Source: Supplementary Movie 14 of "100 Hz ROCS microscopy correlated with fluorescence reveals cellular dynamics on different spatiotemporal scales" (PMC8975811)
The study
The authors develop rotating coherent scattering (ROCS) microscopy, a label-free laser-scattering method (about 160 nm resolution, 10 ms per image), and use it on several kinds of living cells to follow fast movements.

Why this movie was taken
Living J774 mouse macrophages were given a low dose of Latrunculin A (stated as 0.4 nM, dissolved in DMSO), which blocks actin polymerization, and filmed at 100 Hz. Illumination was total internal reflection, so mainly the outer cortex near the coverslip (about 0.2-0.3 µm deep) is imaged. This is not a fluorescence image: each frame is the difference between subsequent ROCS images. Mid-gray means no change in scattered intensity; by the paper's definition (current minus earlier image), white should mean an increase and black a decrease. Single panel. The clock runs from 6.99 to 9.00 s; the description gives the period as 7-9 s after Latrunculin A injection, so the injection itself is not shown. No scale bar is visible in the first or last frame.

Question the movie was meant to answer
Where and when does scattering change across the cell and its edge in the seconds after Latrunculin A is added?

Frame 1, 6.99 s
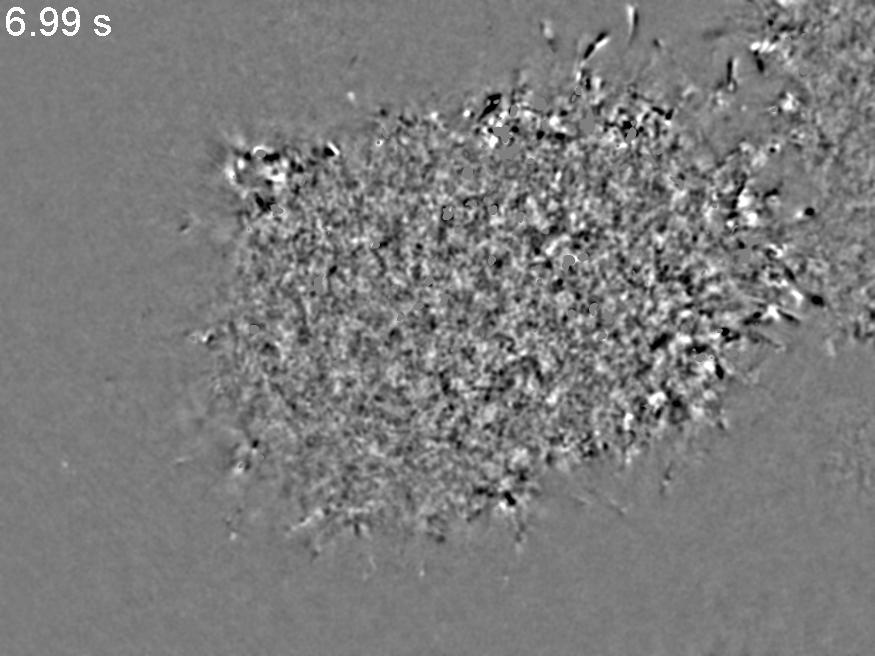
Two J774 macrophages are in view, one whole and a neighbour partly beside it, and the cortex pressed against the glass is still mechanically busy about 7 s after Latrunculin A. In a macrophage, this thin layer of crosslinked actin and myosin lies beneath the membrane, while the margin builds filopodia and ruffles that probe the surroundings; both depend on actin monomers adding to filament ends. Latrunculin A binds those monomers, so filaments that keep turning over should shrink without replacement. The stated 0.4 nM is far below the doses usually used to dismantle actin, so how strong an effect to expect is uncertain.

Scattering changes across the whole adherent footprint as fine, mixed gains and losses, probably from jostling membrane, cortex and nearby vesicles. The surrounding glass is nearly silent but not bare: the undifferenced recording of this same cell shows many long filopodia lying on it, which cancel out here because they are still. The strongest changes cluster at parts of the margin, especially the upper corner away from the neighbour, the upper edge and the side facing the neighbour. There, slender filopodia-like protrusions give paired gains and losses, as expected if they shift sideways or change height. Flat patches inside some strong spots may be detector saturation rather than stillness. Without a pre-drug frame, none of this activity can yet be assigned to the drug.

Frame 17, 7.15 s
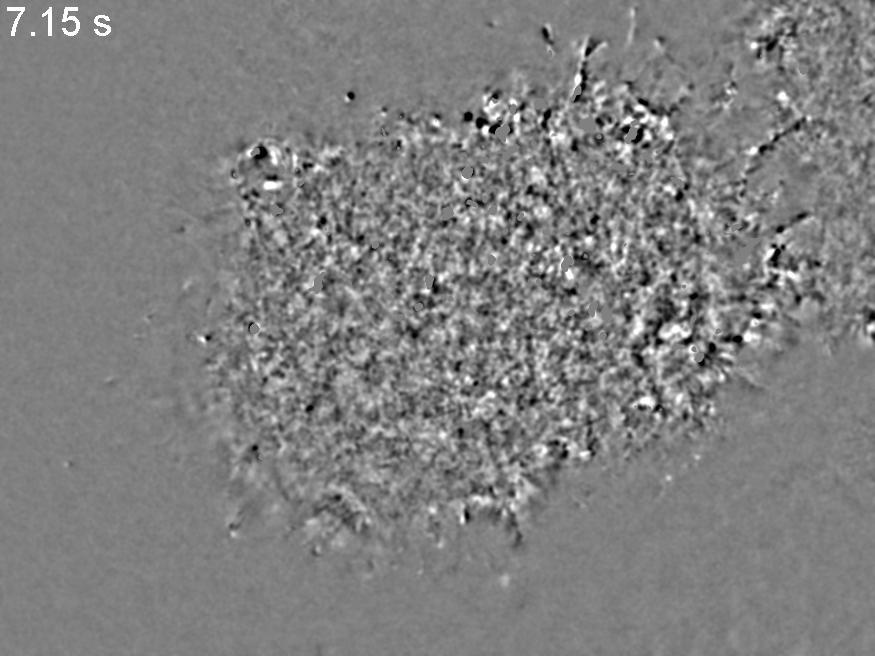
Over these 0.16 s both macrophages keep jostling in place, with no visible retraction or collapse. The grain of gains and losses beneath the whole cell is rearranged throughout, yet the outline holds and the same margin regions stay active: the upper edge, the far upper corner (flickering in strength) and the side facing the neighbour, where a strong patch flares, fades and returns. Filopodia in other cells typically lengthen by about 0.1 µm/s, so polymerization could add only tens of nanometres here. Most of the flicker is therefore probably thermal and motor-driven bending of membrane, filaments and vesicles, which would continue for a while even if monomer supply were cut.

Slender processes above the upper edge and in the gap between the cells now show beaded or paired gains and losses along their length, consistent with shafts swaying or shifting in height rather than growing. The flat patches recur at the same sites, which supports saturation.

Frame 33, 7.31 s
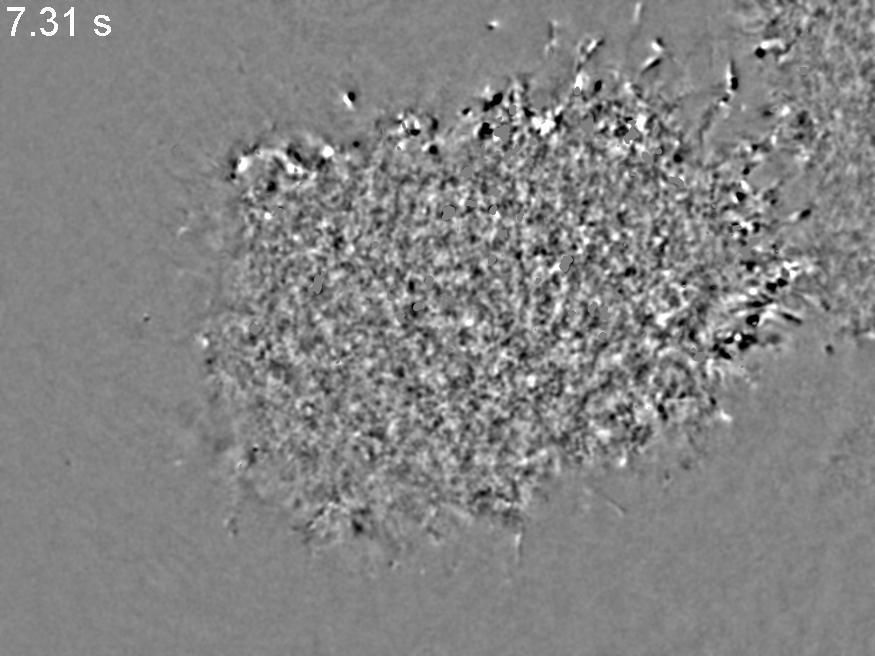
The macrophages still hold their footprint, and the cortex keeps fluctuating without a sustained advance, retraction or thinning of activity. Nothing here yet marks a loss of actin support, although motion alone cannot show how much filament remains.

At the far upper corner, the changes repeatedly form a small ring or arc, strongest along its rim. This is probably a membrane fold or small ruffle whose edge shifts while its base stays put, though interference around one strong scatterer could look similar.

On the side facing the neighbour, several slender, roughly parallel processes now give alternating streaks of gain and loss, as expected from neighbouring filopodia or retraction fibres bending at their own pace. The beaded shaft in the gap at 7.15 s is no longer evident, while another process is conspicuous nearer the upper edge. Since a still filopodium cancels out in a difference image, these probably reflect pauses and bursts of motion, not disassembly and regrowth within 0.16 s.

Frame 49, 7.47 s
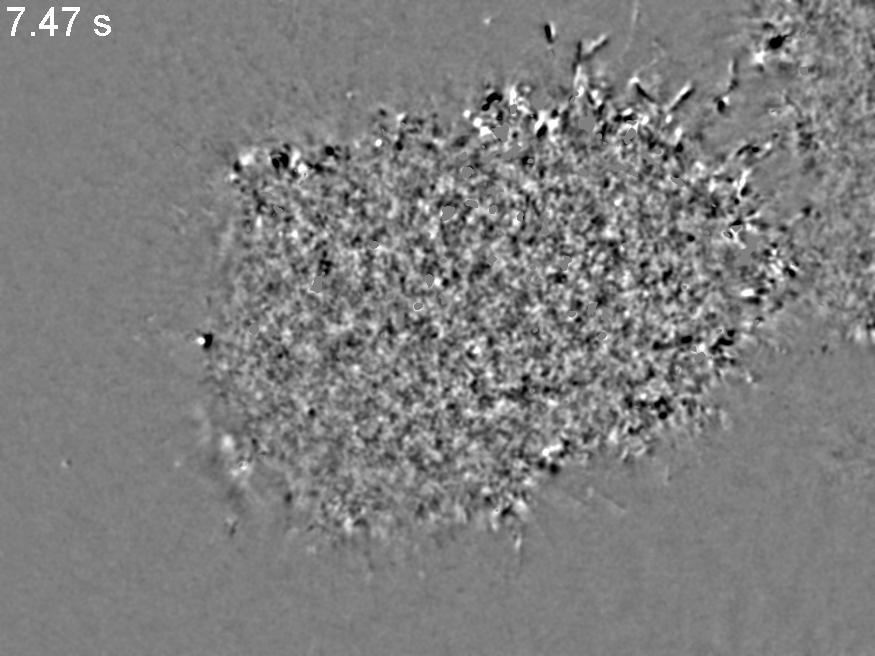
Both macrophages remain spread and keep fluctuating about the same positions, with no directional advance or retraction. The outline holds while the changes at its edge reverse sign or fade within a few hundredths of a second. Such bounded motion suggests structures that are still anchored, probably by remaining actin, adhesions and membrane tension, though it cannot show how much each contributes.

At the far upper corner, the ring reappears near 7.42 s and has broken into separate spots by 7.47 s. Its return at the same site favours a persistent fold or ruffle that moves intermittently over one assembled afresh each time.

Filopodia-like processes beyond the upper edge again give angled, paired streaks close to their earlier sites, consistent with shafts pivoting on fixed bases. The parallel processes facing the neighbour are quieter now, but their signal rose and fell in between, so this is probably a lull rather than filament loss. No drug effect can be separated from this ordinary flicker yet.

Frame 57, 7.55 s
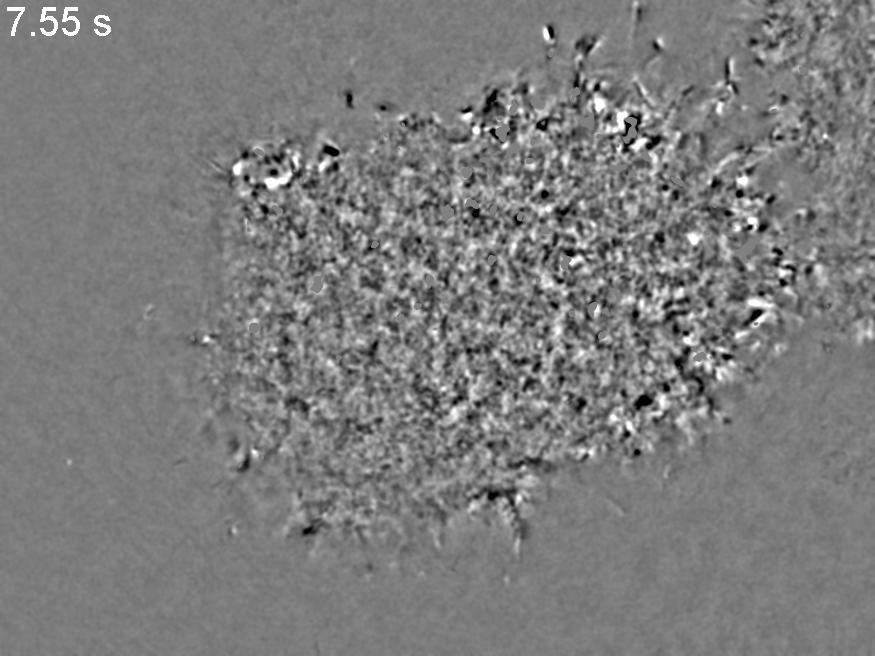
Both macrophages keep their anchored outline while the margin goes on fluctuating, and no region shows progressive retraction or quieting. On the side facing the neighbour, the parallel processes are active again, with paired streaks low on that side at 7.55 s. This supports reading their earlier quiet as a lull, not filament loss.

At the far upper corner, the ring re-forms by about 7.50 s and stays recognisable to 7.55 s, while gains and losses trade places around its rim. A persistent fold whose rim flutters piece by piece would do this, though interference remains possible.

A strong scatterer at the upper edge reverses between gain and loss within 10–20 ms, so its intensity rises and falls back. Filopodial growth at typical rates would add only 1–2 nm in that time, so this is probably membrane or a bundle rocking about a tether. A short process on the lower margin also moves briefly. None of this yet distinguishes a Latrunculin response.

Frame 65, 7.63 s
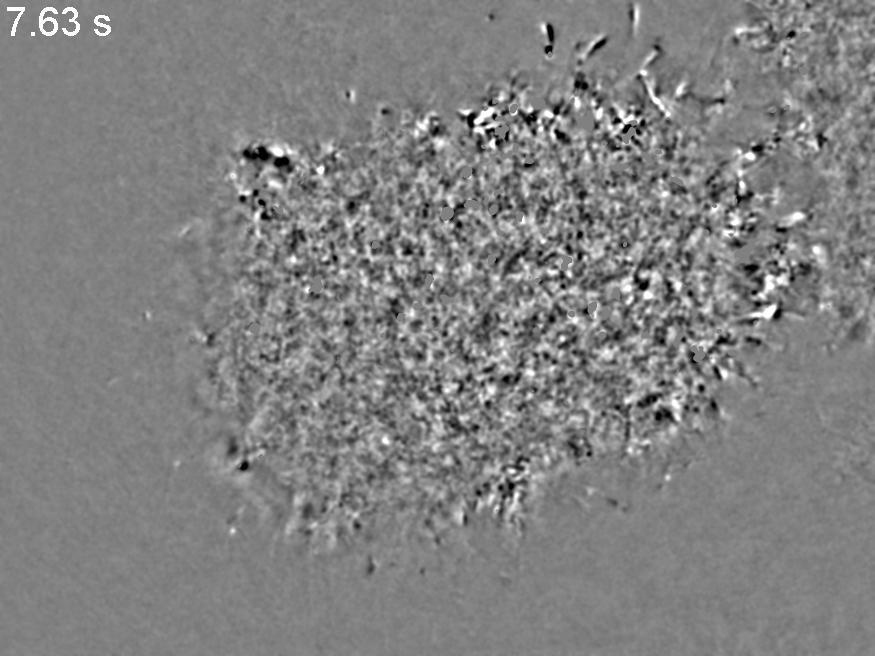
Both macrophages remain spread, and their margins keep fluctuating around fixed sites, still without sustained retraction or quieting. The clearest motion is in the gap between the cells: near 7.59 s a long, slender process gives nearly continuous, side-by-side streaks of gain and loss, but by 7.63 s only scattered, beaded changes remain there. Uniform flanking streaks suggest that much of the shaft shifted sideways together, then moved less or unevenly. A stiff actin bundle could do this, as could a membrane tether under tension, so it does not prove that the actin core is intact.

Above the upper edge, several filopodia-like processes give paired streaks at differing angles at 7.63 s, probably swaying independently. The corner fold shows an arc to about 7.59 s, then breaks into clustered spots, continuing its intermittent motion. The process on the lower margin, earlier called briefly active, moves again near 7.60–7.62 s, so it too is persistent. No Latrunculin response is separable yet.

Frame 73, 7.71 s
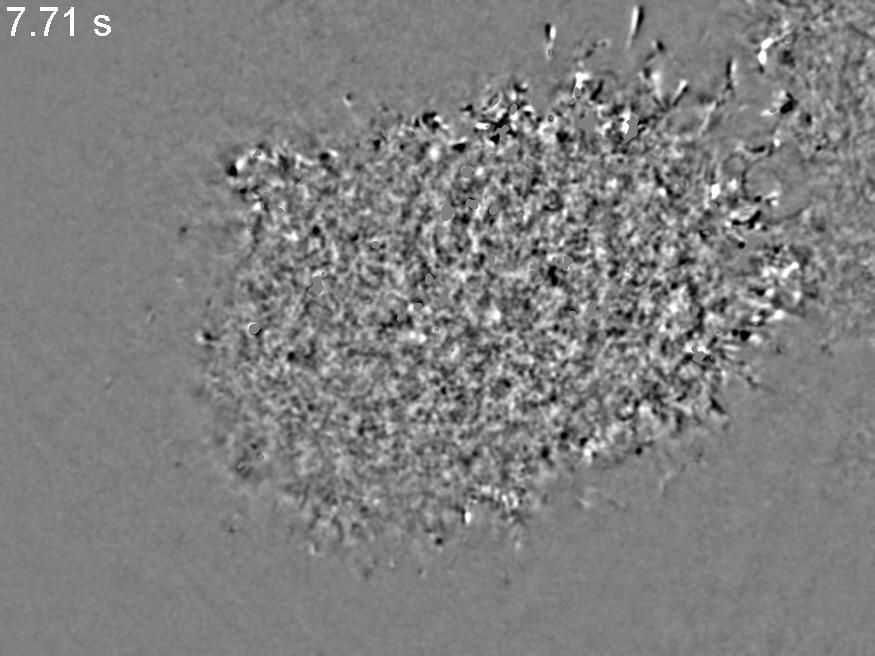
Both macrophages stay spread and anchored, and their margins keep fluctuating about fixed sites without progressive retraction or quieting.

The most telling motion is a small, isolated scatterer just beyond the upper edge. It flips between compact gain and loss every 10-20 ms, strongest near 7.67-7.68 s, without leaving its site. A single-signed spot, unlike the paired streaks of a swaying shaft, suggests bobbing toward and away from the glass through the steep evanescent field. It is probably a filopodial tip or tethered membrane fragment in thermal motion; a particle loosely stuck to the glass is also possible.

The filopodia-like processes above the upper edge keep their positions while their streaks alternate, and one nearer the neighbour shows at 7.64-7.66 s and again at 7.71 s, fitting pivoting on persistent bases. The corner fold forms a ring at 7.64-7.66 s, breaks up, then returns as a partial arc.

This bounded motion still offers no separable Latrunculin response.

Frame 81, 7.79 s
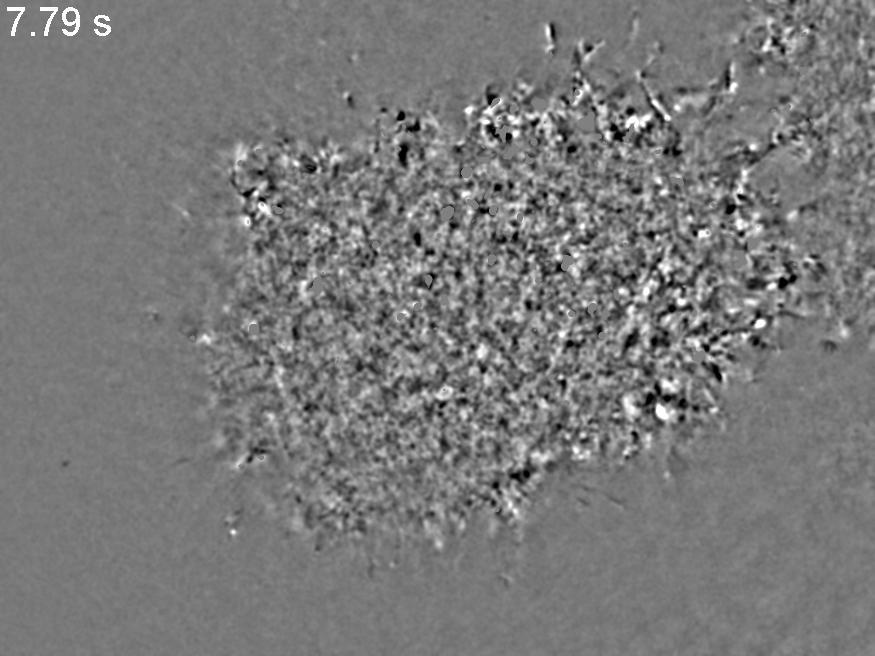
Both macrophages stay anchored, and their margins keep fluctuating without sustained retraction or quieting. On the side facing the neighbour, the cortex just inside the margin briefly shows coarser patches of gain and loss near 7.76 s, and another group lies lower along that side at 7.79 s. Larger patches suggest that stretches of membrane, or vesicles beneath it, shifted together, but these come and go like ordinary flicker.

Above the upper edge, a slanted filopodium-like process shows clear side-by-side streaks at 7.79 s, again fitting a shaft swaying on its base. The corner fold is bold near 7.75-7.76 s, then breaks into spots.

Out on the glass, on the side away from the neighbour, small specks reverse sign at fixed sites from 7.75 to 7.79 s. The undifferenced recording of this cell shows still, adherent filopodia reaching far across this glass, so a speck may be a bobbing filopodial tip or a loosely held particle; motion alone cannot tell them apart, here or at the isolated scatterer off the upper edge. Still no Latrunculin response is separable.

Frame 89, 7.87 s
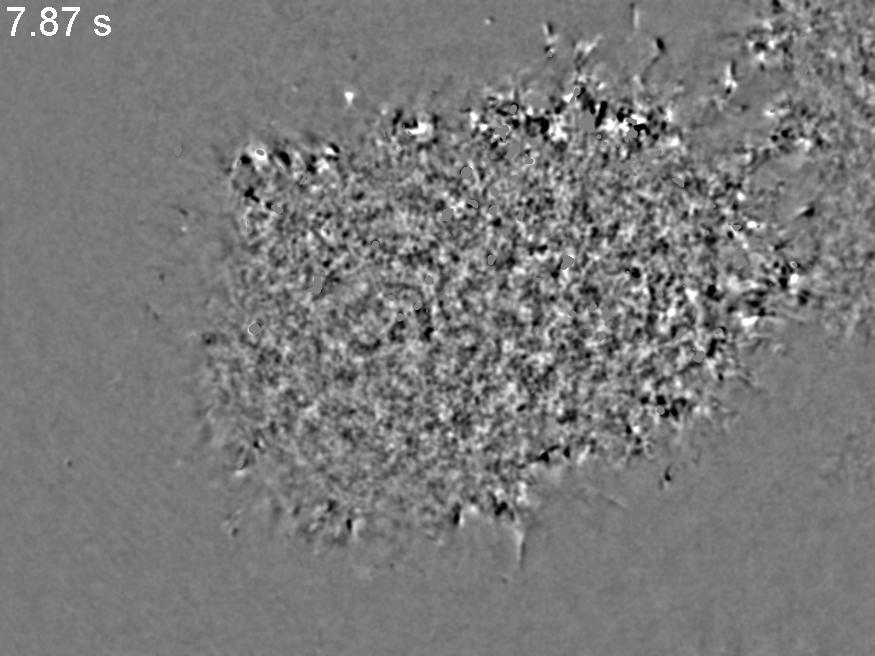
Both macrophages stay anchored with their margins fluctuating about fixed sites, so nothing yet suggests that adhesion or edge support is failing. Above the upper edge, two filopodia-like shafts that converge on one base both give streaks at 7.86 s and quieten by 7.87 s. A shared root, perhaps a common actin bundle or membrane fold, could couple their swaying, although coincidence is possible. The process on the lower margin moves repeatedly from 7.82 to 7.87 s, keeping its base and orientation.

The corner fold forms a partial ring at 7.83-7.84 s, but at 7.82 s and again at 7.86-7.87 s spots of gain and loss line the adjoining upper margin. Its motion probably belongs to a longer flexible edge, not a single isolated ring.

Near the opposite lower corner, a diffuse loss at 7.82 s is followed by gain at 7.83 s, so something briefly scattered less and then recovered, perhaps a membrane flap or drifting particle. The coarse patches facing the neighbour faded by 7.80 s. Still no Latrunculin response is separable.

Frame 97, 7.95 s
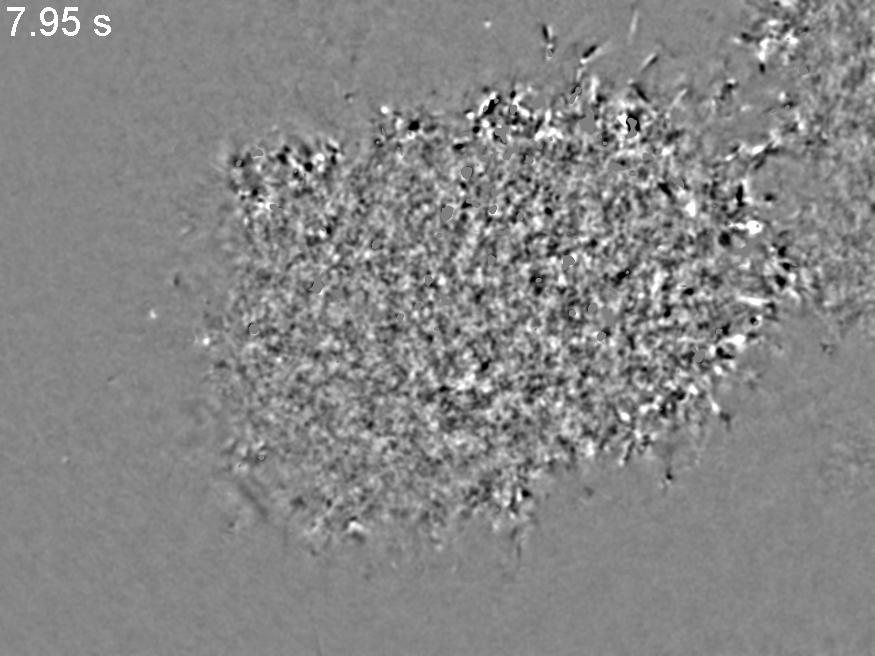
Both macrophages stay anchored while thin processes around the margin keep moving at their own pace. Low on the side facing the neighbour, a fan of short, spoke-like streaks flares at 7.91-7.92 s, then gives way to patchy changes along the margin by 7.95 s. The spokes are probably filopodia or retraction fibres pivoting on closely spaced roots, which would let them move without shifting the edge.

Above the upper edge, several separated shafts are active together at 7.95 s, so I would put less weight on a shared root coupling the converging pair. Thermal swaying is enough, though lingering flow from the injection could also nudge them.

At the lower corner away from the neighbour, a faint, elongated pair of gain and loss lies along the margin at 7.94-7.95 s. A thin membrane sheet or fibre shifting sideways, or changing height, would do this. The corner fold and lower process continue intermittently, and no Latrunculin response is separable.

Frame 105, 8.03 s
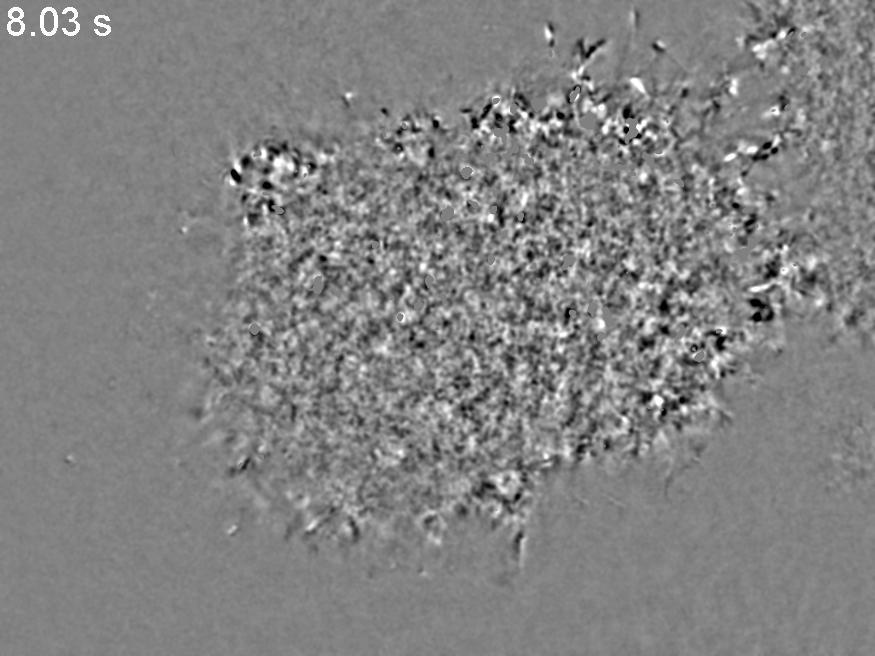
Both macrophages stay anchored, with no sustained retraction or quieting. The sharpest event is low on the side facing the neighbour, where a broad gain at 8.02 s is followed by strong loss at nearly the same place at 8.03 s. Several short parallel spokes beside it also streak at 8.02 s. A membrane flap or filopodial base rocking out and back would do this; net retraction should not reverse in 10 ms.

In the gap, a slender process shows alternating beads of gain and loss along its length from 7.99 to 8.03 s. The beads suggest uneven motion, probably bending, or a tilted shaft changing height and shifting its interference pattern.

The lower-margin process gives long side-by-side streaks at 8.03 s, as if most of its visible shaft swayed together. Fainter threads nearby also move slightly, so this quieter margin carries fine processes too. The corner fold is a compact cluster again, and no Latrunculin response is separable.

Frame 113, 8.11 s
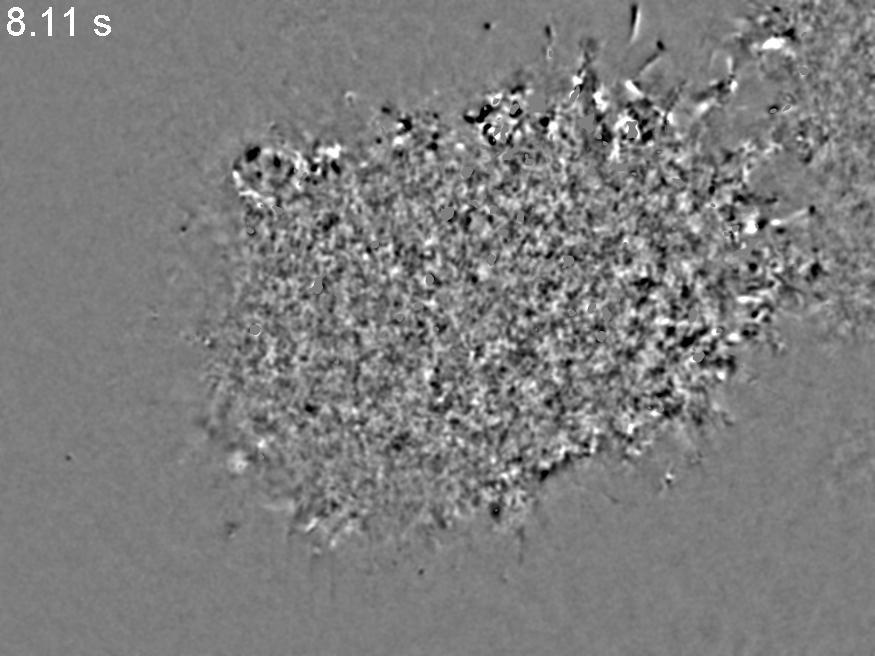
Both macrophages stay anchored, and their margins keep moving reversibly, without sustained retraction or quieting. At the lower corner away from the neighbour, a compact loss at 8.10 s gives way to gain at 8.11 s, much like the loss and recovery at 7.82-7.83 s. If this is the same site, the repetition favours an attached membrane flap over the drifting particle I also considered.

At the upper edge, a wedge of gain at 8.06 s dissolves into mixed changes by 8.07 s. A small ruffle or filopodial root briefly tipping toward the glass could do this, though interference can reverse the sign. Low on the side facing the neighbour, the spoke-like fan returns at 8.08 s, supporting persistent, pivoting processes.

By 8.11 s, two slender shafts above the upper edge and one in the gap between the cells are active, while the lower-margin process is nearly quiet, and the corner fold again forms a ring. These alternating lulls still offer no separable Latrunculin response.

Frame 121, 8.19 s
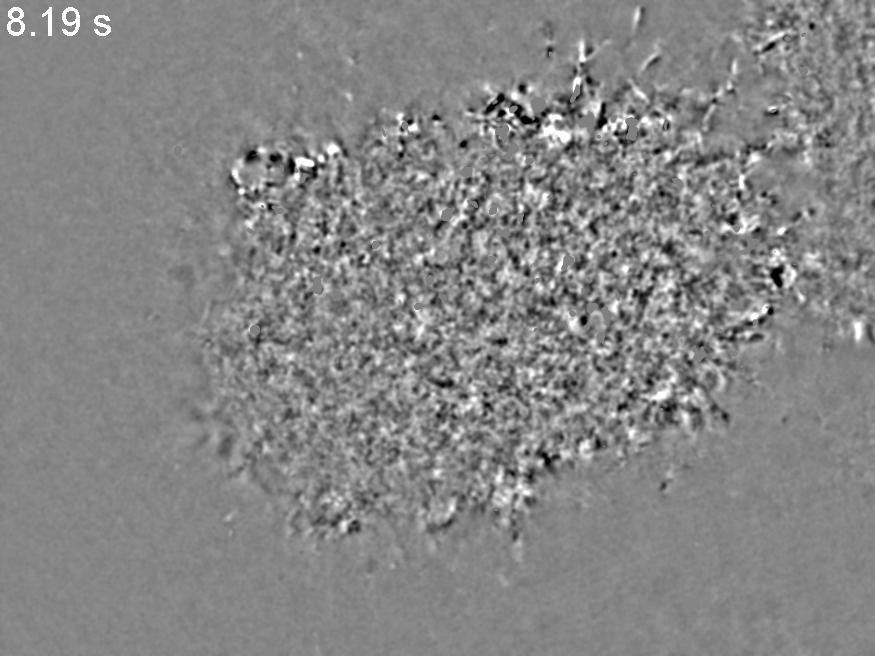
Both macrophages stay anchored, but for a moment the motion beneath the cell becomes more coordinated. At 8.18 s the cortex on the half nearer the neighbour trades its usual patternless grain for short, slanted, gently curving bands of gain and loss, which lose most of that order by 8.19 s. A patch of cortex and membrane shifting together could do this, as could a shallow ripple in its height above the glass. Stage vibration fits less well because the bands are regional, but interference from a moving organelle deeper in the cell remains possible. One such frame is not evidence of cortical failure.

Low on the side facing the neighbour, compact losses just inside the margin at 8.15 s give way to mixed streaks by 8.16 s, so this patch is again moving without net retraction. The lower-margin process swings strongly at 8.16 s after its lull, and the corner ring is back at 8.19 s. Still no Latrunculin response is separable.

